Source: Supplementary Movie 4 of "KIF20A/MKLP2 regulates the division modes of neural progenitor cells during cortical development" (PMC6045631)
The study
The authors ask whether the mitotic kinesin KIF20A has a role in how progenitor cells of the embryonic mouse cortex divide and what their daughters become. They use short hairpin RNAs (shRNAs) to reduce KIF20A, and knockout mice.

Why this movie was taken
It is one of a set following single progenitors and their progeny in culture. Cells were dissociated from E13.5 cortices of Dcx-mRFP reporter mice and infected with lentivirus carrying a control shRNA or shKif20a. The movie text does not say which was used here; the matching figure panel suggests shKif20a. Green is GFP, marking cells that express the shRNA. Red/orange is RFP driven by doublecortin (Dcx), reporting emerging neuronal fate; both together look yellow. Single panel, GFP and RFP overlaid; Supplementary Movie 3 shows phase contrast and RFP of the same cells. Images were taken every 12 min; no clock or scale bar is visible in the frames supplied.

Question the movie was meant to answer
When a GFP-positive cell divides, does the neuronal reporter appear in its progeny, and if so in which cells and when?

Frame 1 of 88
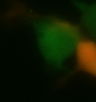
The GFP-positive cell at the centre is probably a cortical progenitor in interphase, carrying the shRNA but not yet showing neuronal commitment: GFP fills its broad, spread body with tapering corners, while its interior has almost no Dcx-RFP. It is not rounded up as a mitotic cell would be. RFP does run along one margin, but this strip continues toward the strongly RFP-positive neighbour, so it is probably that cell's neurite lying against or over the progenitor rather than the progenitor's own reporter. The neighbour, with its bright soma and thin processes, is most likely a young neuron and shows what an active Dcx promoter looks like here. A second GFP-positive cell lies nearby.

In the E13.5 cortex, progenitors divide either to renew themselves or to produce neurons, and one division can give daughters of different fates. Doublecortin, a microtubule-associated protein, is switched on as cells commit to the neuronal lineage, so RFP reports that step, delayed by transcription, translation and fluorophore maturation. KIF20A acts at the central spindle and midbody in late mitosis, and the experiment asks whether reducing it also changes daughter fate. The test is whether RFP rises in neither, one or both daughters, and how soon after division.

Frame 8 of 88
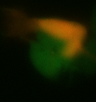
The progenitor has entered mitosis and is now probably two daughters, so it was likely already in late G2 at the start. It pulled in its tapering corners and was a smooth sphere by about 48 min. Such rounding comes from weakened adhesion and cortical actomyosin tension, making room for the spindle. Its GFP brightened then, probably because the cell was thicker. Only 12 min later it was elongated and indented; it is now two GFP-positive lobes meeting at a notch, re-spreading and unequal in visible area, though the neuron hides part of one. Furrowing was therefore quick and not obviously blocked, but GFP cannot show the midbody or whether abscission is complete.

Neither lobe has clear Dcx-RFP of its own. The neighbouring neuron shifted its soma into the process lying along the progenitor, resembling somal translocation. This supports the earlier neurite reading and means yellow at the border is probably overlap, not a daughter's reporter.

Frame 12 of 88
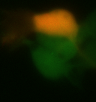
The two presumed daughters are settling after division, staying in contact while they re-spread, with no sign yet of neuronal commitment about 70 min after furrowing. The neuron helps to show this: it withdrew the lobe of soma draped over the smaller daughter within about 12 min and became compact, leaving a thin process beyond it. The daughter it uncovered has GFP but almost no Dcx-RFP, and the little there is matches the glow in empty space at the same distance from the soma, which strengthens the view that the earlier yellow border was overlap. A dim seam now partly separates the daughters, and faint thin processes extend from their edges, probably as adhesion and actin-driven protrusion return after mitosis. Sister contact is common this early and does not itself show delayed abscission.

The missing RFP says little about fate, since a newly activated Dcx promoter would need longer to produce visible reporter. The neuron's soma kept moving the same way as before division, along its leading process, by small steps each 12 min. This fits continuing somal translocation better than a single exploratory shift.

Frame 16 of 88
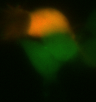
The daughters now behave as two separately shaped cells about 2 h after furrowing, which supports completed furrowing, though a thin midbody bridge would still escape GFP. A darker cleft first separated their bodies more clearly. The daughter beside the neuron then gathered into a compact oval, while its sister, rounded until the last 12 min, drew out into a wedge with one corner toward the neuron and a faint process pointing away. Separate GFP patches had come and gone near that sister, probably tips of exploratory protrusions. The new taper probably reflects actin-driven spreading and renewed adhesion. Polarised shape alone does not mean neuronal fate, since progenitors also extend processes.

Both bodies still lack clear Dcx-RFP. The daughters now look similar in area, so their earlier inequality probably owed much to overlap and spreading.

The neuron slid away along the pair, trailing a thin process and pressing a concave face against a dim RFP-positive structure, so it remains motile; whether this is sustained migration is uncertain.

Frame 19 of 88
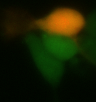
The daughters are diverging in shape about 2.6 h after furrowing, but neither has visibly switched on Dcx. The wedge-shaped sister lengthened into a bipolar spindle, mostly within the first 12 min, with a fine process from its outer end; its dimmer GFP fits a cell spreading thinner. Its sibling stays compact, and the cleft between them is now distinct along much of their border. Unequal spreading or contact with the neuron could explain this, so it is not evidence of different fates.

A small GFP-positive dot at the daughters' border moved toward the neuron and may now sit at the compact daughter's corner. It could be a midbody remnant, but a vesicle or membrane fragment is equally possible, so it cannot settle abscission.

The neuron rounded up, then within the last 12 min its soma jumped back toward its trailing process, drawing its formerly concave side into a taper. This reversal argues against the sustained migration considered earlier, and suggests stop-and-go somal movement driven by actomyosin and microtubules.

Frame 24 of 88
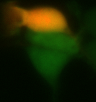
The daughters have largely swapped shapes about 3.6 h after furrowing, so their earlier divergence was reversible remodelling rather than a stable difference. The spindle-shaped sister retracted its end beside the neuron and shortened into an oval, then within the last 12 min broadened against its sibling and tapered again into an outer process. As it withdrew, the formerly compact daughter stretched along the neuron's flank into the vacated space. Actomyosin contraction, renewed protrusion and changing adhesion probably drive this, with the neuron perhaps also pushing or dragging on the cells.

Neither daughter shows clear Dcx-RFP. The one against the neuron has a faint RFP tint, but it is no stronger than the neuron's out-of-focus glow at the same distance in empty space.

The neuron's process thinned and appeared forked before its soma advanced toward the fork in the last 12 min, trailing a thin process. This fits process-first, stepwise somal movement. The fork clasps a round, granular cell that phase contrast of the same field shows without doubt. The dim RFP over that cell could be its own, or could come from the neuron's thin ending spread across it.

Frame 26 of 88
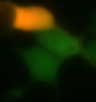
The daughters are sliding past each other and remodelling about 4 h after furrowing, still touching along a now oblique cleft. The daughter beside the neuron withdrew its end from under the advancing soma and shifted its bulk the opposite way. Its sister kept its outer process but thinned it, and within the last 12 min grew a second one from a new corner, leaving a blunt, concave edge between the two. The faint GFP patch beyond that corner is the splayed tip of the new process, which phase contrast shows joined to the cell. Adding a process while keeping another fits continuing exploration by actin and adhesion turnover, rather than a settled polarity.

Neither daughter shows definite Dcx-RFP. The faint tint in the nearer one persists although the soma has moved away, so haze from the soma is a less complete explanation, but the neuron's trailing process still borders that cell.

The neuron kept advancing for both intervals, filling its forked neck with soma and cupping the smooth, rounded neighbouring cell that its ending grips.

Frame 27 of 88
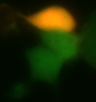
The neuron has reversed again: within 12 min its soma pulled off the neighbouring cell and moved back over the daughter beside it. Its concave front became a taper ending in a thin process that still points toward that cell. This probably means the soma was pulled back by actomyosin and microtubule motors while the tip stayed attached, so the previous advance was another bout of back-and-forth movement. RFP over the neighbouring cell fell as the soma left, although phase contrast shows the cell itself still there. Most of that dim RFP was therefore probably the neuron's own soma and thin ending lying across an almost unlabelled cell.

The daughter beneath the soma shortened and became rounder, perhaps squeezed by the neuron, and its slightly brighter GFP fits a thicker body. Its sister kept its blunt wedge, and the cleft is less distinct. The GFP patch beyond the sister became more compact, as its new process gathered its splayed tip.

Neither daughter has definite Dcx-RFP. The nearer one's faint tint, however, now exceeds the glow in empty space at the same distance from the soma, the first hint that some of it may be its own.

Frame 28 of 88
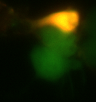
The neuron continues its backward stroke about 4.4 h after furrowing: its soma has moved farther from the neighbouring cell and become a compact wedge, drawing its thin leading process into a broader neck. Actomyosin contraction behind an attached tip would probably do this. Its yellow core need not mean a fate change: compaction concentrates fluorophore, and with the red saturated in the core only the green can still rise.

The daughter beside it spread into the vacated space, bulging beneath the neck as the soma indents it. Its sister lost its blunt corners and rounded, while a faint lobe and fine filaments appeared on the opposite side of the pair; their owner is unclear. The GFP patch at the tip of the sister's new process faded, but phase contrast still shows the process, now drawn out as a thin strand. The process has thus thinned rather than retracted.

The nearer daughter remains more RFP-tinted than its sister, but the brighter soma could cast much of that haze, so neither shows definite Dcx-RFP.

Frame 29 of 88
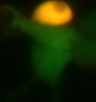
The neuron has let go of the neighbouring cell: within 12 min its RFP-rich leading process disappeared and its soma rounded into a dome at the edge of the pair. Loss of the tip's adhesion would probably do this, with a few RFP specks left along the old path as possible remnants. The soma did not spring farther back; it lifted away and shifted slightly forward again, so recoil alone is not enough. RFP over the neighbouring cell stays well below its level while the neuron held it, so most of that signal was probably the neuron's own ending. A round RFP-poor area in the soma is bright in phase contrast, so a vacuole is more likely than the nucleus.

The daughter beside the neuron flattened along its underside and sent a GFP-positive arm into the vacated path, up to the neighbouring cell. Its sister drew from a rounded body into a wedge with a thin outer process, while the nearby lobe and filaments disappeared, so both daughters are still exploring.

The nearer daughter's faint RFP tint extends into parts away from the soma and exceeds the haze expected there, which mildly favours its own early Dcx reporter, but residual neurite could still explain it.

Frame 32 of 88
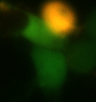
The daughter beside the neuron is moving its body into the arm it had extended, so that arm now looks like the start of a directed shift. Over about 36 min its GFP-rich bulk gathered at the end facing the rounded neighbouring cell, leaving a concave edge strung between two drawn-out corners that cups that cell. A clearer cleft now separates the daughters. The sister stayed wedge-shaped for 24 min, then shifted away as a blunter, elongated body.

The neuron swung forward along the pair and briefly became bilobed, then within 24 min swung back, reoriented and pushed its soma down over the daughter, with a faint new process pointing away from its former path.

A thin strand runs from the daughter's upper corner toward a small RFP-positive patch. This could be its own process tip or retained neurite. The daughter's slight RFP tint reaches its end farthest from the soma, where it is about three times the glow in empty space at the same distance. Its RFP relative to GFP is also nearly three times its sister's, which bleed-through alone would not give. Weak Dcx expression is now the likeliest reading, with an overlying neurite the main alternative.

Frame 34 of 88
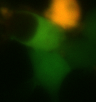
The daughter beside the neuron has reversed about 5.6 h after furrowing, so what I called a directed shift was another temporary excursion. It held its position for 12 min, then pulled its GFP-rich bulk back toward its sister while two thin arms stayed forward, clasping the rounded neighbouring cell that phase contrast shows in the deepening cup. Cortical contraction between anchored arms could do this, or that cell could be pushing in.

The neuron withdrew first, and its yellow core faded as it left the daughter and its red fell below saturation. Its overall balance of RFP to green barely changed, so most of the yellow was saturation and overlap. It later flattened along their border.

The nearer daughter is now probably expressing Dcx. RFP fills its outline despite the soma's retreat and stops sharply at the cupped edge, about three times the glow in empty space at the same distance. Relative to GFP it is also about three times the level in its sister, which still sits at the bleed-through floor. Haze and bleed-through cannot give that pattern.

The sister regrew a tapered outer process and then a side corner, so it too is still exploring.

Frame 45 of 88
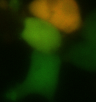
One daughter is accumulating its own Dcx reporter while its sister is not clearly doing so, about 7.8 h after furrowing. Over this interval the daughter beside the neuron gained RFP relative to its GFP by about half, gradually and throughout its body, even as the neuron's own RFP dimmed; haze from the neuron should have weakened instead. Bleed-through would keep that ratio fixed, so it cannot explain the rise. The sister stays close to the bleed-through level at less than a third of its sibling's ratio. This points to unequal timing, or perhaps unequal fate, since the sister could still follow.

The Dcx-positive daughter lost its two long arms within 24 min, keeping only a short concave end as it became a block and then a plumper oval. The sister repeatedly reshaped, then extended a thickening process with a swollen tip away from the pair, so process growth does not track Dcx.

The neuron broadened into two lobes along the daughter's flank. The second lobe began as a small spike from its soma and thickened, so it is more likely the neuron's own than another cell. Its total RFP hardly changed as it dimmed, which fits spreading rather than bleaching.

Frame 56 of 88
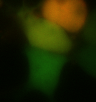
The daughter beside the neuron is expressing Dcx by about 10 h after furrowing, while its sister shows only a trace of RFP. The first daughter's RFP rose steadily relative to its GFP and across its whole body, from about 0.6 to 0.8 of its GFP signal, even though its GFP did not brighten. Bleed-through should keep that ratio constant, and haze should be strongest next to the neuron, so reporter accumulation is the better explanation. The sister's ratio is about 0.2, barely above where it began. The division therefore looks asymmetric in timing; the sister could still follow.

The Dcx-positive daughter stayed oval for most of the interval, then extended a broad tapering process into space the neuron had left. This may be an early neurite, but its earlier arms retracted. The sister's process lost its swollen tip within 24 min and thinned over the next hour or so, and the cell now spreads as a block against its sibling.

The neuron drew in its second lobe over about an hour and became compact, leaving a notch, so the lobe was its own rather than another Dcx-positive cell.

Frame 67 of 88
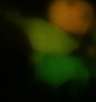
The asymmetric reporter pattern has held to about 12 h after furrowing: Dcx-RFP fills the daughter beside the neuron, while its sister keeps only a weak, even red signal, about a quarter of its GFP. The first daughter's RFP-to-GFP balance wavered around 0.8 to 0.9 without a clear net rise. The neuron brightened along with it midway, so that change is probably focus or illumination, and reporter level may be approaching a plateau. The sister's weak signal has crept up from its early level and does not fall off away from its sibling, so it is not simply haze; very low Dcx activity or autofluorescence could give it. A faint RFP-tinted flap overlies one edge of the sister near their border. It is more likely the sibling's overlapping protrusion.

The Dcx-positive daughter lost and regained its tapered process, which now reaches farther and is opposed by a pointed end, giving a bipolar outline. This could be a young neurite, though it is not yet stable.

The sister first lengthened into a column, then within about 48 min withdrew its far end and flattened along its sibling, spreading a sideways arm as a GFP-positive neighbour receded. A bright GFP dot shifted along its flank, perhaps a vesicle or membrane fragment.

The neuron stayed round and nearly stationary, unlike its earlier back-and-forth movement.

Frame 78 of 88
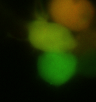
Strong Dcx-RFP is still confined to one daughter about 14.4 h after furrowing, while both daughters have become more compact. The sister rounded and its GFP brightened, then within about 24 min it relaxed into a dimmer wedge. Over the last hour it drew in again and is now compact and bright, tapering only at its outer end. Its weak, even red signal brightened with the GFP and is still less than a third of its sibling's relative level. The brightening that accompanies each rounding fits a thicker cell rather than new GFP. Weaker adhesion and stronger cortical tension could explain this shape. A progenitor approaching another mitosis is possible, but the earlier relaxation shows that rounding alone is not evidence of division.

The Dcx-positive daughter stayed spindle-shaped until about an hour ago, then plumped into an oval. Its RFP and GFP brightened together, so compaction explains this better than further Dcx activation. Its broad process was lost, leaving a tuft of fine protrusions near the neuron, so no stable neurite formed. The RFP-tinted flap over the sister disappeared and briefly returned at the border, supporting a sibling protrusion.

The neuron slid over this daughter, creating brief overlap, then withdrew: its quiet spell was only a pause. A second, dimmer RFP-positive body has appeared beside them, probably another young neuron coming in.

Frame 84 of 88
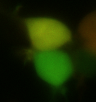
The asymmetric reporter pattern passes a useful test about 15.6 h after furrowing. The neuron slid along the Dcx-positive daughter's flank, then within the last 12 min left the field. The dim RFP-positive body now at the edge, across a dark gap, is probably not the neuron but the separate, weaker cell that was already beside it. The daughter kept RFP throughout its body, at the same level relative to GFP as several hours ago. Haze or overlap cannot explain this, so its own Dcx expression is well supported. A brief yellow brightening where the neuron had pressed against it faded as the neuron left.

The sister keeps its weak, even red signal, about a third of its sibling's relative to GFP, even with the bright neuron gone. It has not divided in this interval, but it stayed compact and bright: it rounded most fully about 12 min ago, then tapered at its outer end, where fine protrusions remain, while a side process came and went. Cortical contraction could produce this, and so could a cell preparing for mitosis; the frames do not decide. A faint RFP-tinted tuft beside it at the border is more likely its sibling's.

The Dcx-positive daughter lost its earlier tuft and sharpened one corner, which briefly sent out a thin process. A faint tip remains beyond it, but no stable neurite has formed.

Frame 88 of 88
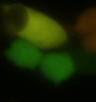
The weakly labelled sister has divided, showing that it stayed a cycling progenitor while its sibling switched on Dcx strongly. It withdrew its outer process and became a smooth sphere, then within 12 min furrowed into two joined lobes, and 12 min later became two similar-sized GFP-positive cells. They are already regaining corners, and their dimmer GFP fits smaller, re-spreading cells. The first division therefore looks asymmetric in fate, not just timing: one Dcx-expressing daughter and one that divided again about 16 h later.

The new cells show only the mother's weak red signal, about a third of their aunt's relative to GFP, and the movie ends too early to judge their fates. Furrowing was again quick, so any KIF20A loss here did not visibly block it, though abscission is unresolved.

The Dcx-positive daughter elongated and now curves thin arms around a rounded neighbouring cell, which phase contrast shows filling the dark area. It has not divided, consistent with neuronal commitment. One lineage cannot establish KIF20A's effect.

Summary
The lineage produced one daughter that switched on Dcx strongly and one that kept cycling, fitting an asymmetric progenitor division. The GFP-positive progenitor rounded by about 0.8 h and furrowed at about 1 h. Its daughters stayed in contact but repeatedly reshaped, probably through actomyosin contraction, protrusion and changing adhesion. Until about 4.6 h the RFP over the daughter beside the Dcx-positive neuron was no more than the neuron's glow. It exceeded that glow from about 5.2 h and filled the cell's outline by 6.6 h. Relative to GFP it doubled again by about 11 h, then levelled off, and it persisted after the neuron left at 16.6 h. The sister's red signal crept up slowly from about 0.13 to 0.27 of its GFP, against about 0.8 in its sibling; very low Dcx activity or autofluorescence could explain it. The sister rounded briefly at 13.6 h, stayed compact from about 15 h and divided at about 17.2 h. The movie ended at 17.4 h with one Dcx-positive cell and two GFP-positive cells with only that weak signal. Dcx-RFP marks neuronal commitment with a delay, so the decision preceded the visible signal. Furrowing was quick both times, but GFP could not show the central spindle, midbody or abscission.

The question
Yes: the reporter appeared strongly in one of two first-generation daughters, the one beside the neuron, first detectable about 4 h after furrowing and probable by 5.6 h. At frame 19 neither daughter exceeds the neuron's glow. At frame 27 the nearer daughter first does. At frame 34 its outline is filled with RFP, about three times the glow expected there and three times its sister's RFP-to-GFP ratio. That ratio is 0.6 at frame 45 and 0.84 at frame 56, while the sister stays near 0.2. Frame 84 removes the overlapping-neuron explanation. By frame 88 the sister has divided, and its progeny are too young to judge. The pattern matches the authors' label of a progenitor-neuron division. In their progenitor-progenitor movie both daughters stay without RFP, and in their neuron-neuron movie both gain it. One lineage, with uncertain shRNA identity, cannot show whether KIF20A loss caused this pattern. Later papers from this line of work report that losing KIF20A shifts cortical progenitors toward differentiative divisions (PMC7446295) without noticeable failure of cytokinesis (PMC8113472), so normal furrowing here fits either shRNA.

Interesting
1. The daughter that became Dcx-positive had the longer contact with the neuron. Contact might promote commitment, though newborn neurons carrying Delta are thought to keep their neighbours proliferating through Notch (PMC7345741). Confidence is low: this is one case, and the sister also approached the neuron. Compare isolated pairs with pairs touching neurons, with and without Notch inhibition.

2. Dcx expression preceded stable polarity: the Dcx-positive daughter repeatedly lost its processes, while its sister kept or regrew thin ones for hours. Reporter gain without a lasting neurite is well supported here; separate control of commitment and neurite stability is speculative. Image longer, with actin and microtubule reporters and neuronal markers.

3. The dividing sister carried a weak red signal that doubled slowly and did not depend on distance from its Dcx-positive sibling. It may be low Dcx promoter activity in a cell that still divides, or autofluorescence. Imaging GFP-positive cells without the RFP transgene would separate these, and Sox2, Pax6 and Tbr2 staining would identify the progenitor type.

